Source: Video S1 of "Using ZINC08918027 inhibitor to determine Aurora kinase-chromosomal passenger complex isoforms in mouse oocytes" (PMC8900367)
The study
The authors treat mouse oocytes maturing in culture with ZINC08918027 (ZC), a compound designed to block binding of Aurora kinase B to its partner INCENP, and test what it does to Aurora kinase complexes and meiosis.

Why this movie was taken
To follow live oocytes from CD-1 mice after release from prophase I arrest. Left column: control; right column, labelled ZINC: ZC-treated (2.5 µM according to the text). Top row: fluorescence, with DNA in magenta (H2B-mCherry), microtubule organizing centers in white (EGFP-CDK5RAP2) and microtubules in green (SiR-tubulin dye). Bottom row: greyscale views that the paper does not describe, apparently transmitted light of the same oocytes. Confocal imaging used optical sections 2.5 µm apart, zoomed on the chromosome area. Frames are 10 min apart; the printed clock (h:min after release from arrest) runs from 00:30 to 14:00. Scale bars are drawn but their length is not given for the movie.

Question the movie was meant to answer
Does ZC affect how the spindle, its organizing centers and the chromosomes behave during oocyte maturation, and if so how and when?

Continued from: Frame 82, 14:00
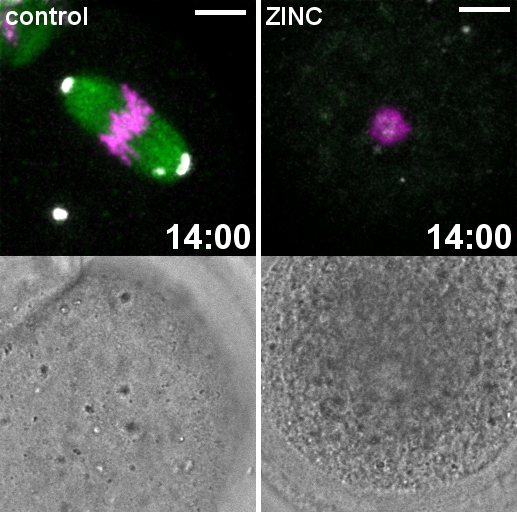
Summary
The control oocyte sorted its MTOCs to two poles and balanced its chromosomes between them, without centrioles. Two compact MTOCs and condensing bivalents (00:30) gave way to a growing microtubule array. CDK5RAP2 opened into meshes by about 02:30, bivalents moved to the array's surface by 03:30, and MTOCs marked both ends by 04:10, the last stray mesh reaching a pole at 05:50. A loose bivalent belt tightened into a plate by 07:40. The spindle turned and probably moved toward the cortex before homologs separated at 08:30. The polar body bulged out at 08:40 and its microtubule bridge was lost by 10:20. A meiosis II spindle formed from about 10:00 and held aligned chromosomes from 12:30 to 14:00, consistent with metaphase II arrest.

The ZC oocyte began with a microtubule-rich mass and several peripheral MTOCs. That mass collapsed by about 01:20, leaving chromosomes balled around MTOCs, and no spindle, homolog separation or polar body was detected. The cell then declined: its cytoplasm stopped moving between about 03:30 and 04:50, it shrank away from its zona by 08:00, and at 10:00 it abruptly turned coarse and lost CDK5RAP2 signal, probably dying.

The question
The movie answers partly. The ZC oocyte loses its early microtubule mass between 00:30 and 01:20, and its chromosomes and MTOCs stay clumped, while the control becomes bipolar (04:10–05:50), divides (08:30) and reaches metaphase II (12:30). Because collapse came about two hours before any visible decline, it fits ZC blocking spindle maintenance from the start. But only one oocyte per condition is shown, they differ already at 00:30, and the treated one was visibly failing from about 04:00, so its missing anaphase is weak evidence for a meiotic block and after 10:00 none at all. Early toxicity could explain both collapse and death. Tubulin below detection, or hidden among the chromosomes, cannot be excluded, and the movie cannot show whether Aurora B/C–INCENP, Aurora A or another target is responsible.

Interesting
1. ZC microtubules collapse after an initial mass forms. ZC may prevent maintenance rather than first nucleation. The inward collapse with the MTOCs is clear in this oocyte; its cause is not. Test: fix oocytes every 15 min for tubulin, track EB3 growth, and add or wash out ZC after spindle assembly.

2. The ZC cytoplasm freezes, the cell shrinks, and then it degenerates within 10 min. Slowed streaming with clumped chromosomes also follows disturbed glucose metabolism (PMC3747264), so general toxicity is a real alternative; loss of microtubules alone might also quiet the cytoplasm. The sequence is secure here, its cause open. Test: image vehicle, ZC and nocodazole oocytes with a viability dye and an ATP sensor, and see whether washout at 03:00 restores movement and spindles.

3. MTOCs gather inside the ZC chromosome ball instead of opening into meshes. Microtubule loss alone might cause this, or reduced Aurora A activity, which is needed for MTOC fragmentation (PMC8102010). Test: compare ZC with nocodazole and an Aurora A inhibitor, measuring phosphorylated Aurora A and INCENP-bound Aurora B/C.

4. The control's meiosis II array becomes bipolar in about 1 h, against over 3 h in meiosis I. Already remodelled MTOCs or quickly restored CDK1 activity could speed sorting. The timing difference is fairly secure here, its explanation speculative. Test: time many oocytes, ablate MTOCs after anaphase I, and monitor a CDK1 sensor.

